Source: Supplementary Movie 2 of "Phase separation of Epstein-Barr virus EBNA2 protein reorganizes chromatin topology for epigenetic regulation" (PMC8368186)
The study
EBNA2 is a viral nuclear protein that activates viral and host genes. The authors express fluorescently tagged EBNA2 in cultured human cells and test whether it undergoes liquid-liquid phase separation, and whether that bears on how host chromatin is organised.

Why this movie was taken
It is one of three movies in which live cells were exposed to different concentrations of 1,6-hexanediol (2, 5 or 10%), a compound widely used to probe phase separation in cells; this one is the 5% treatment. The cells are HEK 293T transiently transfected with scFv-mNeonGreen-EBNA2. Green is mNeonGreen and reports where the tagged EBNA2 is; there is no other marker. Single panel, confocal live imaging. 1,6-hexanediol was added during imaging, but the frame at which it was added is not stated. 20 frames; no clock is printed and the frame interval is not given. Scale bar 5 µm.

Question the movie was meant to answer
Does the distribution of tagged EBNA2 in a living cell change during exposure to 5% 1,6-hexanediol, and if so, how and when?

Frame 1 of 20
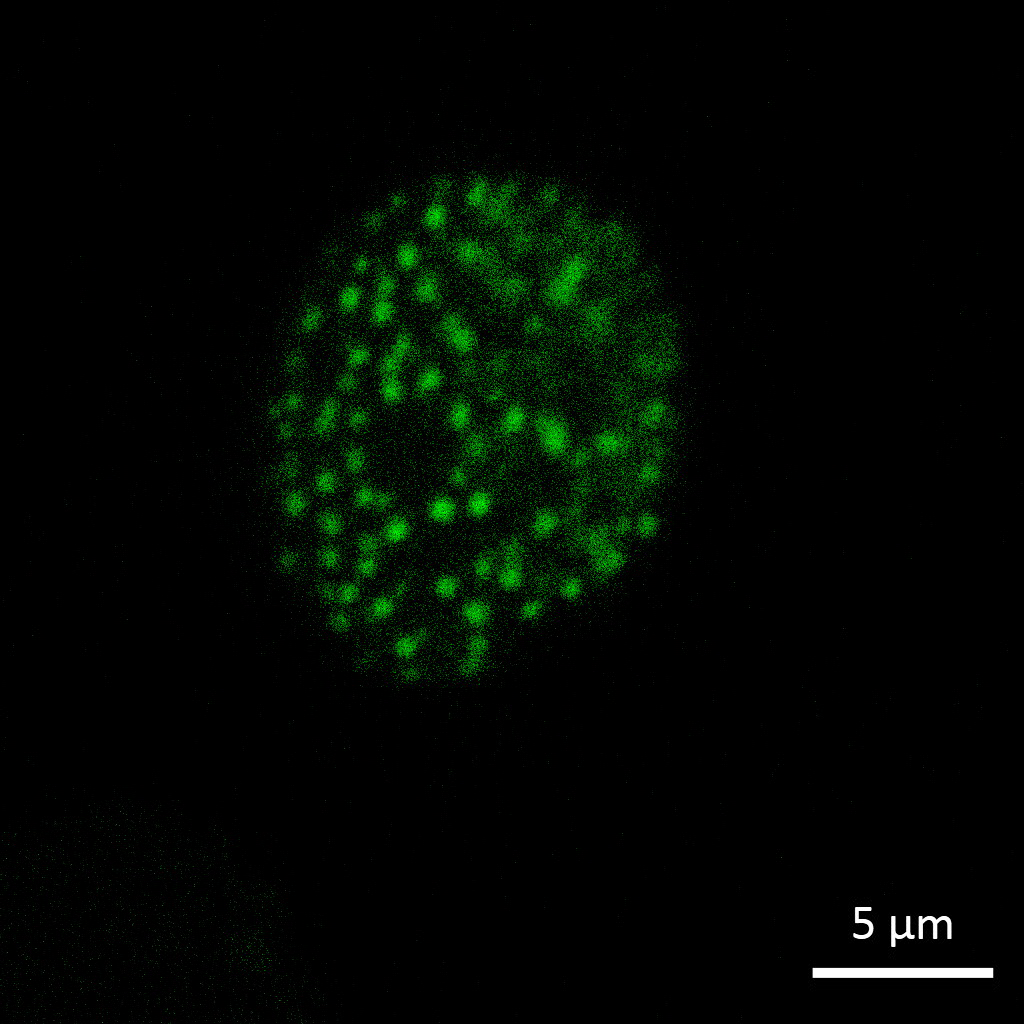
The cell is holding its tagged EBNA2 in dozens of separate nuclear foci, with a thinner pool spread between them. The nucleus is about 11 by 14 µm, and most foci are roundish and about 0.5 to 0.8 µm across. A few are larger or elongated, and these could be touching neighbours, fusing droplets or protein lying along chromatin; one frame cannot separate these. Toward one side the signal is more diffuse, perhaps because foci there lie out of focus. A few rounded areas nearly lack EBNA2 and are probably nucleoli, though no marker confirms this. The cytoplasm is almost empty, as expected of a nuclear protein, and an adjacent cell seems to express very little.

From other work, EBNA2 does not bind DNA directly: it reaches viral and host enhancers through partners such as RBPJ and recruits coactivators such as p300. Its disordered, proline-rich regions could support many weak contacts, concentrating it into condensates.

Hexanediol weakens hydrophobic contacts, so liquid-like foci should release EBNA2 into the nucleoplasm, while firmly bound or aggregated protein should resist. It also perturbs chromatin and membranes, so dissolution would not by itself prove phase separation. The foci look intact, so the drug has probably not yet acted.

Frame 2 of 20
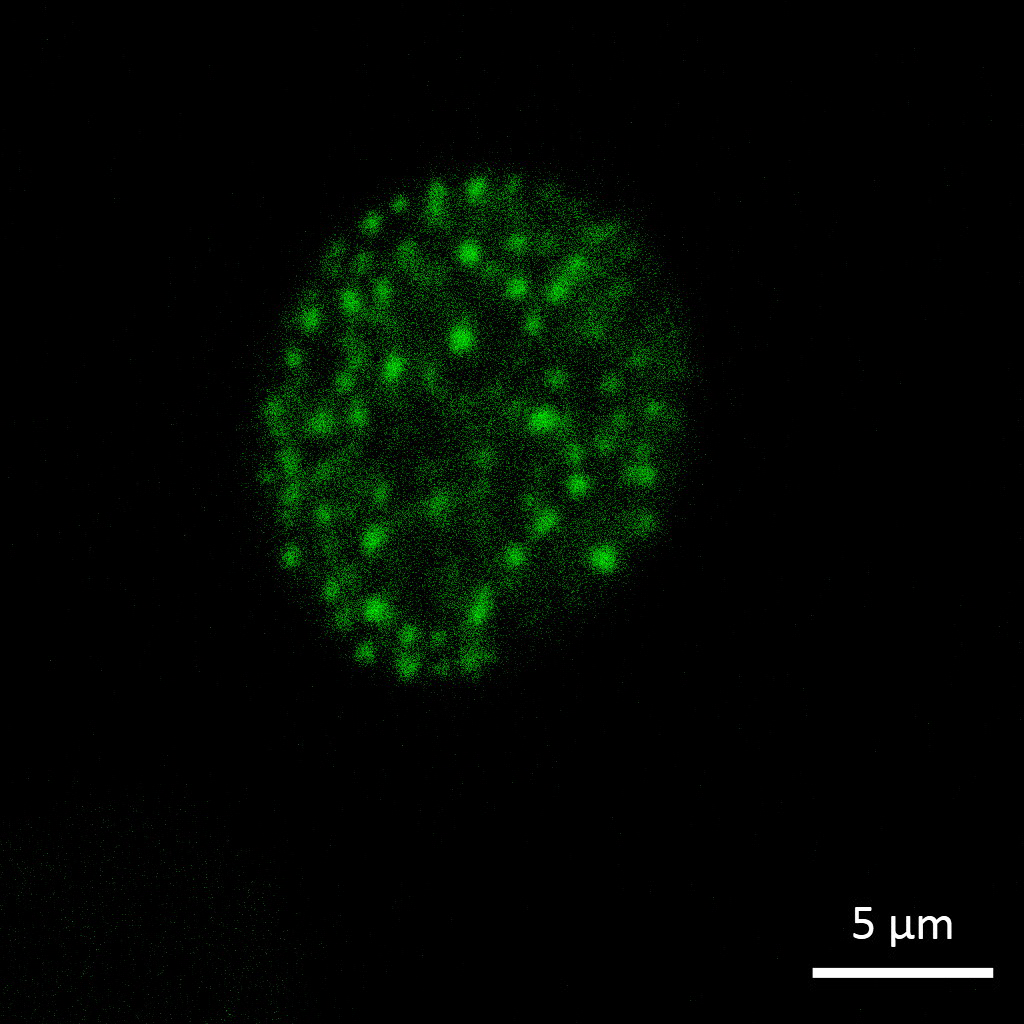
The nucleus is still holding its EBNA2 in foci, but the optical section seems to pass through a different layer of it. About half of the foci can be matched to the first frame. Others in the nuclear interior have faded or gone, including a bright neighbouring pair, while several bright foci now stand where there was little signal before. Losses balanced by gains of this kind fit foci moving through focus.

The pool between foci is brighter, by about 60% in the left half, including the dark area there that is probably a nucleolus, but hardly at all in the right half. EBNA2 released by hexanediol should spread through the nucleoplasm rather than stay on one side, and release alone would not widen the nuclear outline by about 3% or raise the section's total signal by about a tenth, as seen here. A section cutting past the nucleolus explains these together. A small early release cannot be excluded from one interval, but nothing here requires it, and EBNA2 stays inside the nucleus.

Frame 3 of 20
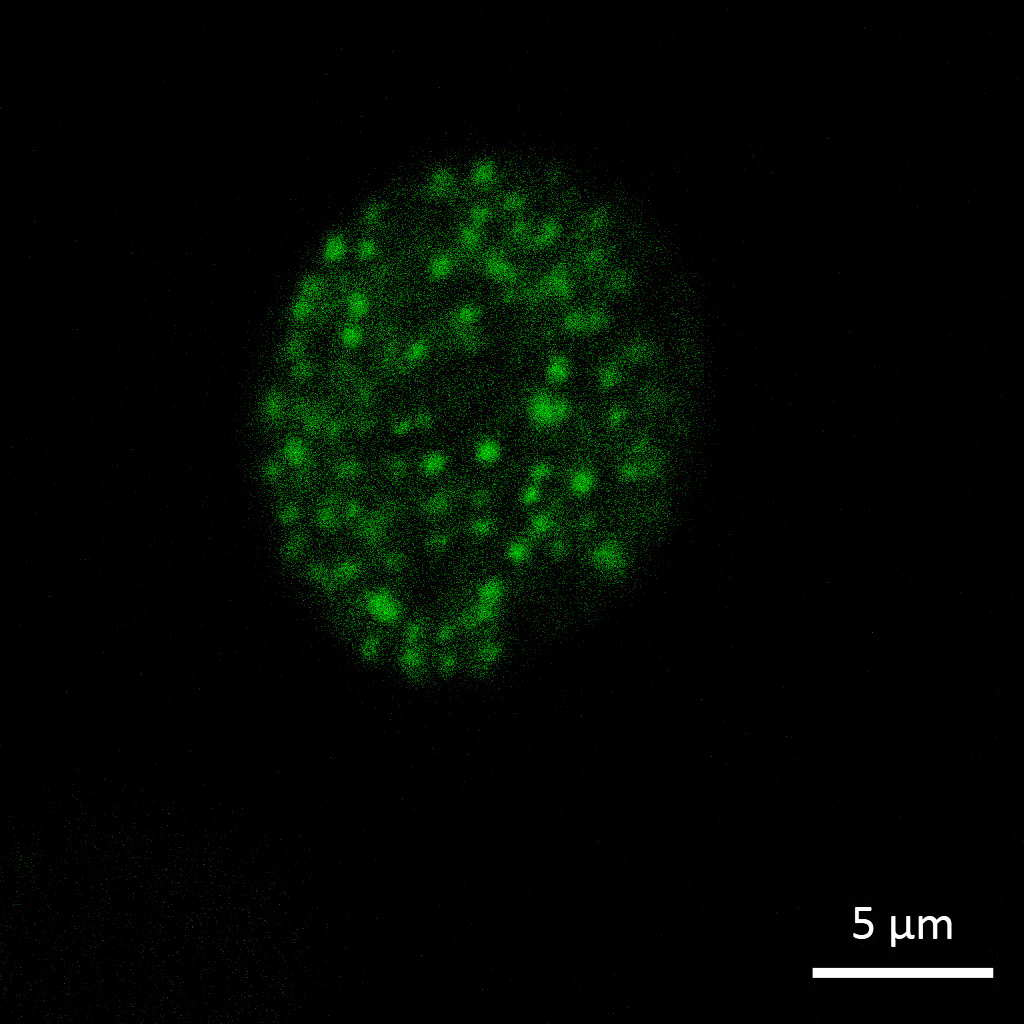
The nucleus is still keeping its EBNA2 in dozens of foci, and the section through it has changed again. Several foci have faded or gone, including a bright one in the lower interior, but two compact foci now stand near the nuclear centre where there was only faint signal. The nucleoplasmic pool is unchanged, so the lost foci have not been emptied into it; exchange of foci through the optical plane explains the step better than hexanediol release.

Foci toward the lower edge stay almost in place, while those in the upper half are harder to match and the upper nuclear boundary lies about 0.4 µm further out. The nucleus has probably tilted, shifted or slightly swelled, moving foci in and out of focus. One large focus has gained a shoulder, which could be a droplet joining it or simply a neighbour overlapping. Either the drug has not been added yet, or these foci are so far withstanding it.

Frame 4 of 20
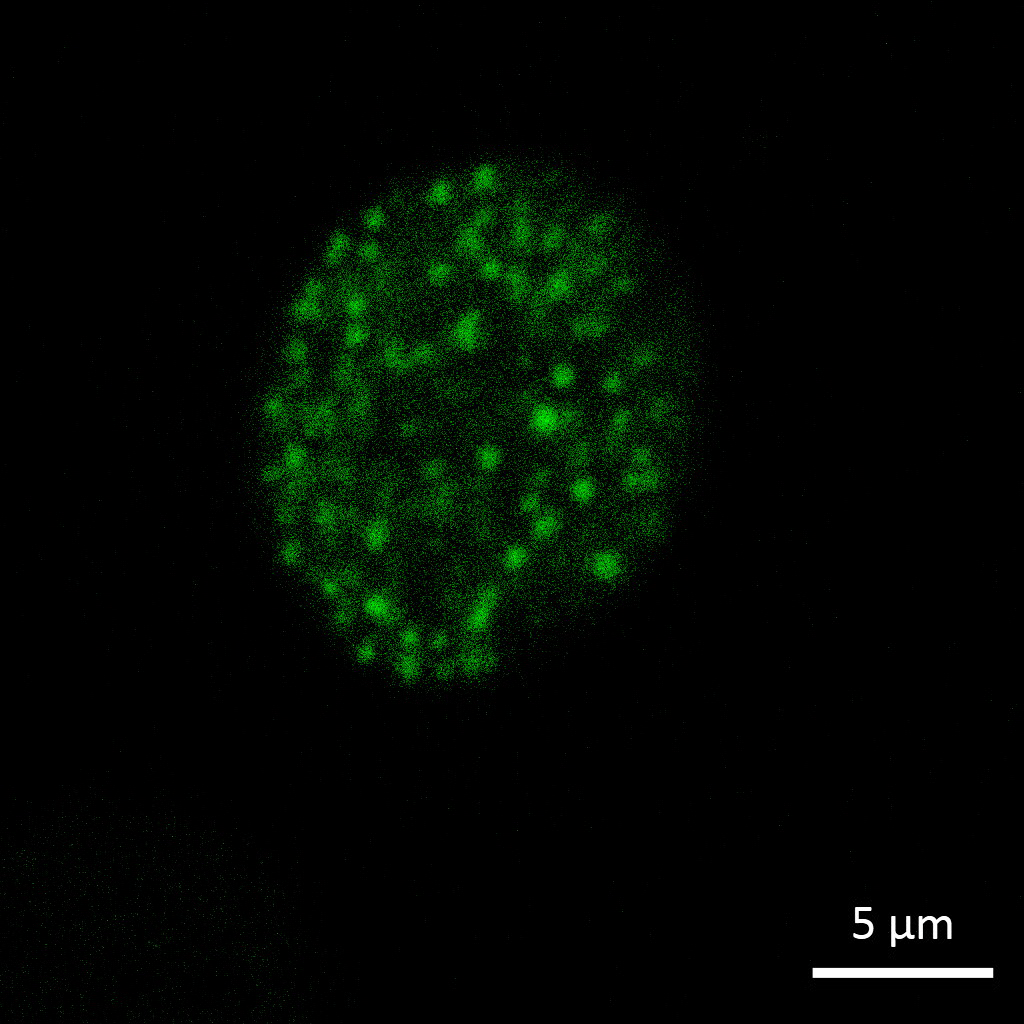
The nucleus is still holding EBNA2 in discrete foci and shows no net release; instead, foci that had dropped out of view are coming back. The bright focus in the lower interior that was lost in the last interval stands at its old place again, and so does a large one in the upper interior. Most foci match across this interval, and the arrangement now resembles that of frame 2 much more than frame 3 did. Foci that had dissolved would be unlikely to re-form at the same sites, so the section is moving back through the nucleus.

Matched foci have shifted together by about 0.15 µm, as expected if they are carried by the drifting nucleus rather than wandering freely. One of the two that appeared near the centre last time has largely faded, as a focus leaving the plane would. The large focus with the shoulder is rounder and brighter with only a faint companion, which needs no fusion if the companion left focus. The nucleoplasmic pool is unchanged, and any hexanediol effect remains undetectable.

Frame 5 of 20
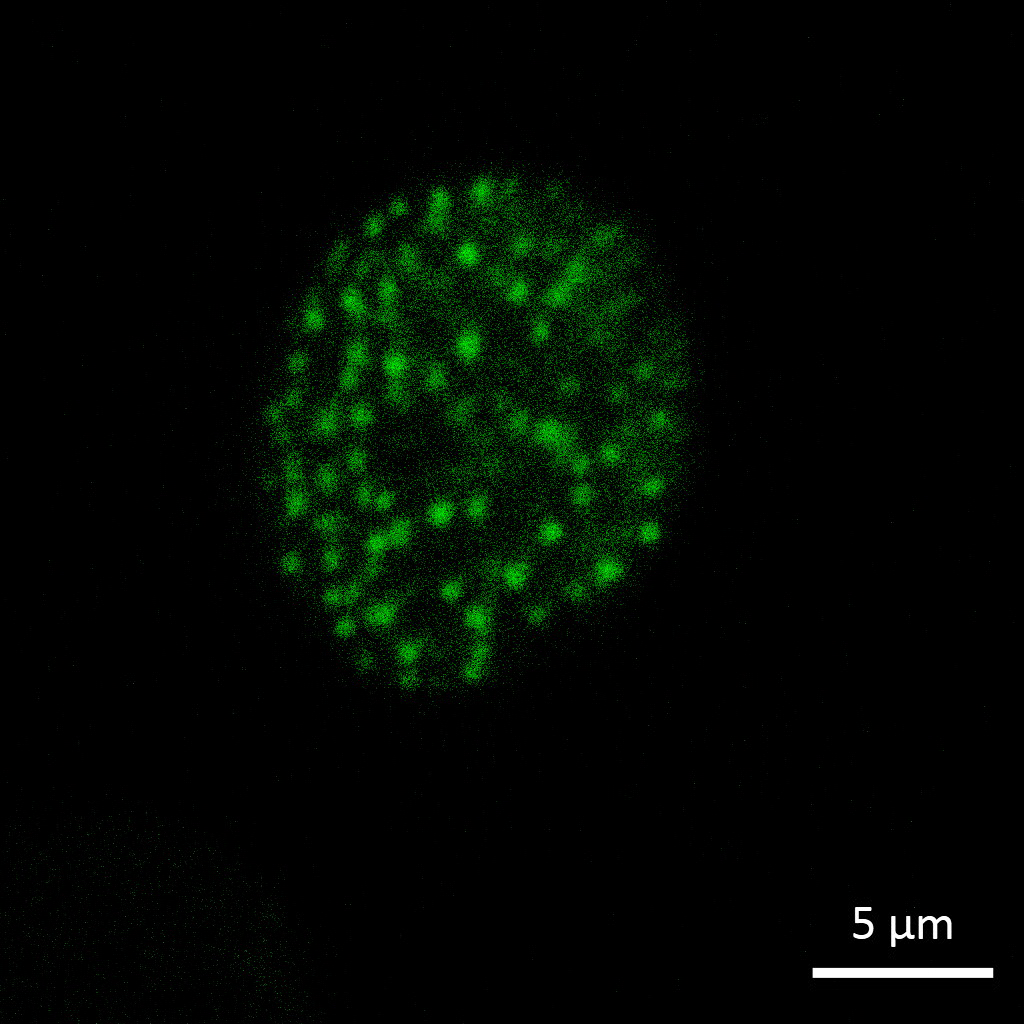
The nucleus is keeping its EBNA2 foci at fixed places, because the section has returned to a layer already seen and the same foci are there. Most of the foci of frame 2 can be matched again, and the bright pair below the centre sits where it did in frame 1, having been out of view in between. The foci look sharper than in the last frame because different ones are in focus, so this is neither new condensation nor a recovery from hexanediol.

Matchable foci have shifted downward together by about 0.3 µm, and the upper boundary has drawn back by a similar amount, so the nucleus is drifting as a unit while it passes through the plane. The elongated focus in the upper interior is rounder, as in frame 2, and the large focus right of centre is again elongated with a dimmer extension. Such reversals are better explained by neighbours passing through focus than by droplets fusing or relaxing. The nucleoplasm between foci has not brightened, so release is still not evident.

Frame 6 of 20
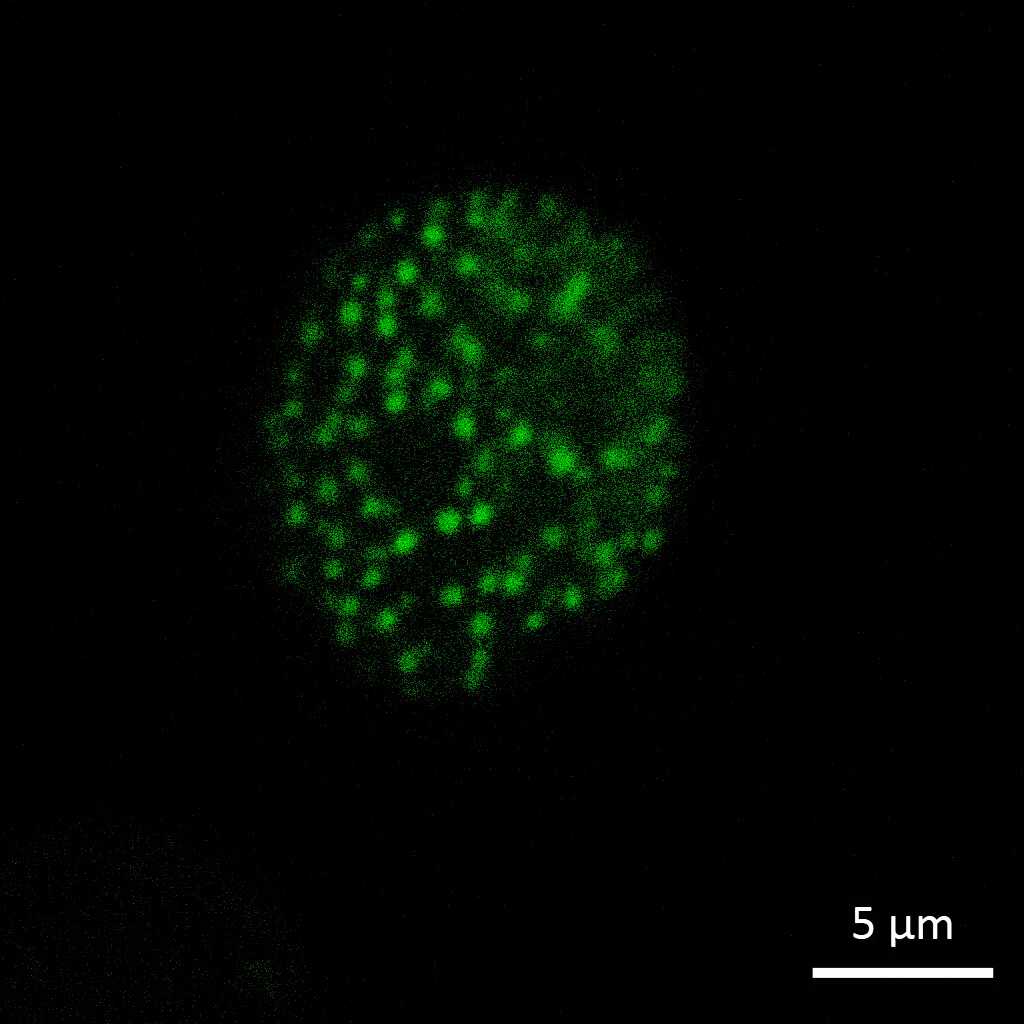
The nucleus now shows almost the same EBNA2 foci as at the start: about nine in ten of the foci of frame 1 are present again, in the same arrangement and about 0.35 µm further down. The excursion of the intervening frames was therefore the nucleus moving out of the section and back, with the foci essentially unchanged and no sign of dissolution. It also shows that the foci hardly move relative to one another, to within about 0.1 µm, as expected if they are tethered to chromatin or confined by it.

Toward the upper right several small foci have given way to an even haze. The same sector looked equally diffuse in frame 1, and the pool there has not risen, so this is the section rather than hexanediol release. The dark area left of centre, probably a nucleolus, is clearly outlined by foci again. Since the last frame, foci in the upper left have moved down by about 0.3 to 0.4 µm and those near the lower edge by about 0.2 µm, which fits continuing drift with a slight tilt.

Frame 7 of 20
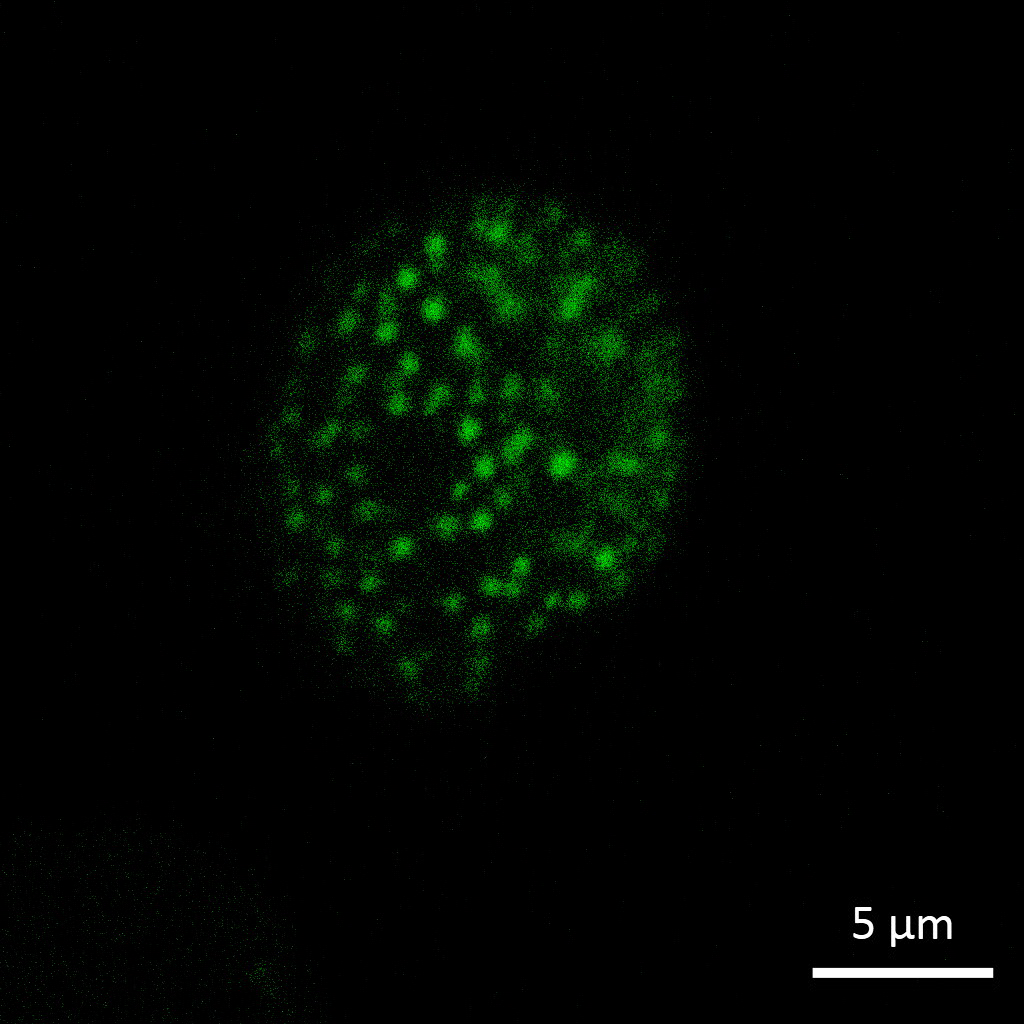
The nucleus is still keeping its EBNA2 in foci, and the section has now moved on past the layer seen in frames 1 and 6. Two foci have appeared right of the upper centre and others stand out near the upper boundary, while the nucleoplasm around them looks no brighter.

Along the left edge and in the lower interior, many foci keep their positions but are dimmer, whereas several in the centre are brighter and more compact. The pool between the left-hand foci has dimmed too, by about a quarter, and the section as a whole carries about 15% less signal. Release from the foci would have raised that pool, so the left side is probably tilting out of the plane. Matchable foci have again moved downward together, by about 0.1 to 0.3 µm. One central focus has become elongated, perhaps because a neighbour has come into view beside it. No hexanediol effect is evident yet.

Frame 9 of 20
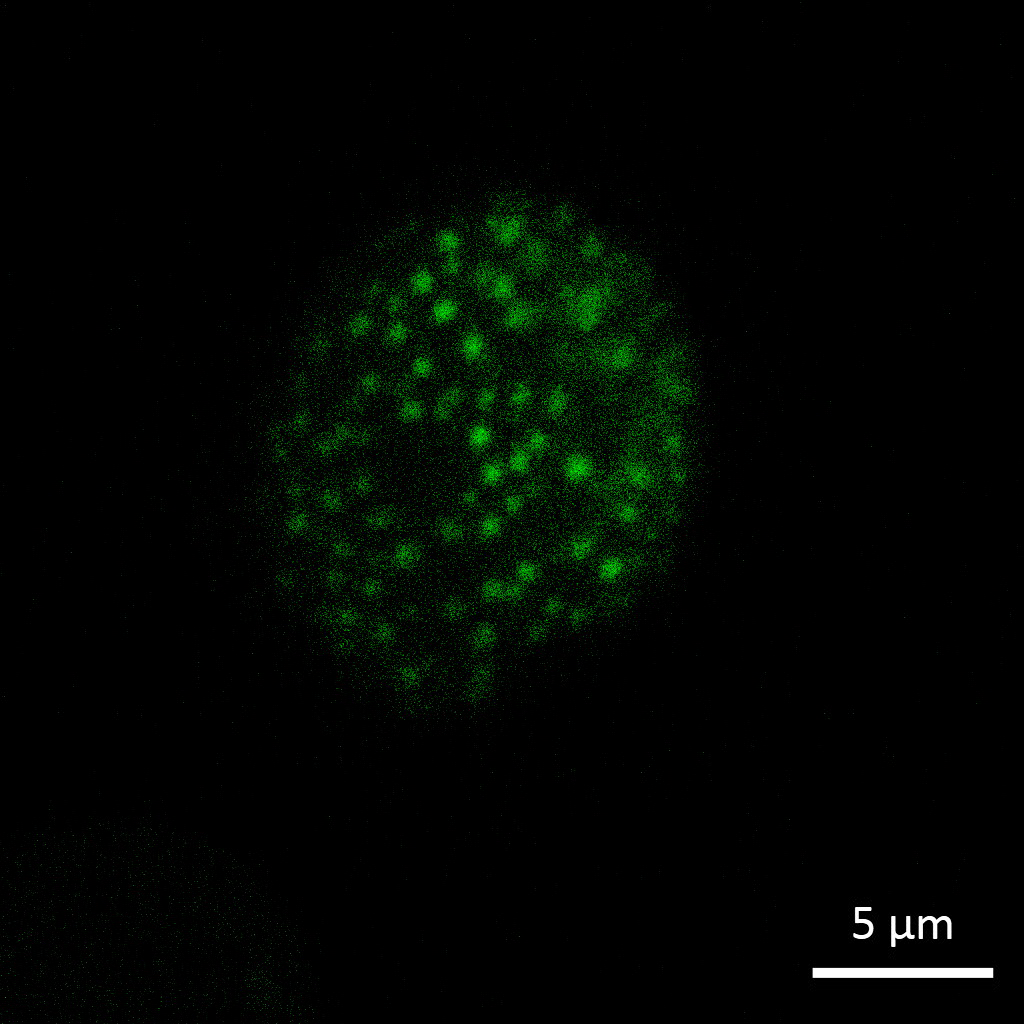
The nucleus keeps nearly all its EBNA2 foci, and the loss of signal is uneven across it. Foci along the left and lower edges hold their places but have lost about a third of their contrast, while those on the right are unchanged. The pool around the left-hand foci has not risen to account for the loss, so the left side is probably still leaving the plane of focus.

A first hint of hexanediol release appears elsewhere: in the last step foci around the centre lose about a fifth of their contrast, and the pool on the right brightens by less than a tenth. This is small enough that focus could also explain it, and only a continuing rise of the pool with fading foci would confirm release.

Matched foci have moved about 0.3 µm right and slightly down, more at the top than at the bottom, as in a turn of one to two degrees. Spacing across the nucleus grows by only about 1%, so there is no real evidence of swelling. The elongated central focus has resolved into two, supporting overlapping neighbours rather than a single droplet.

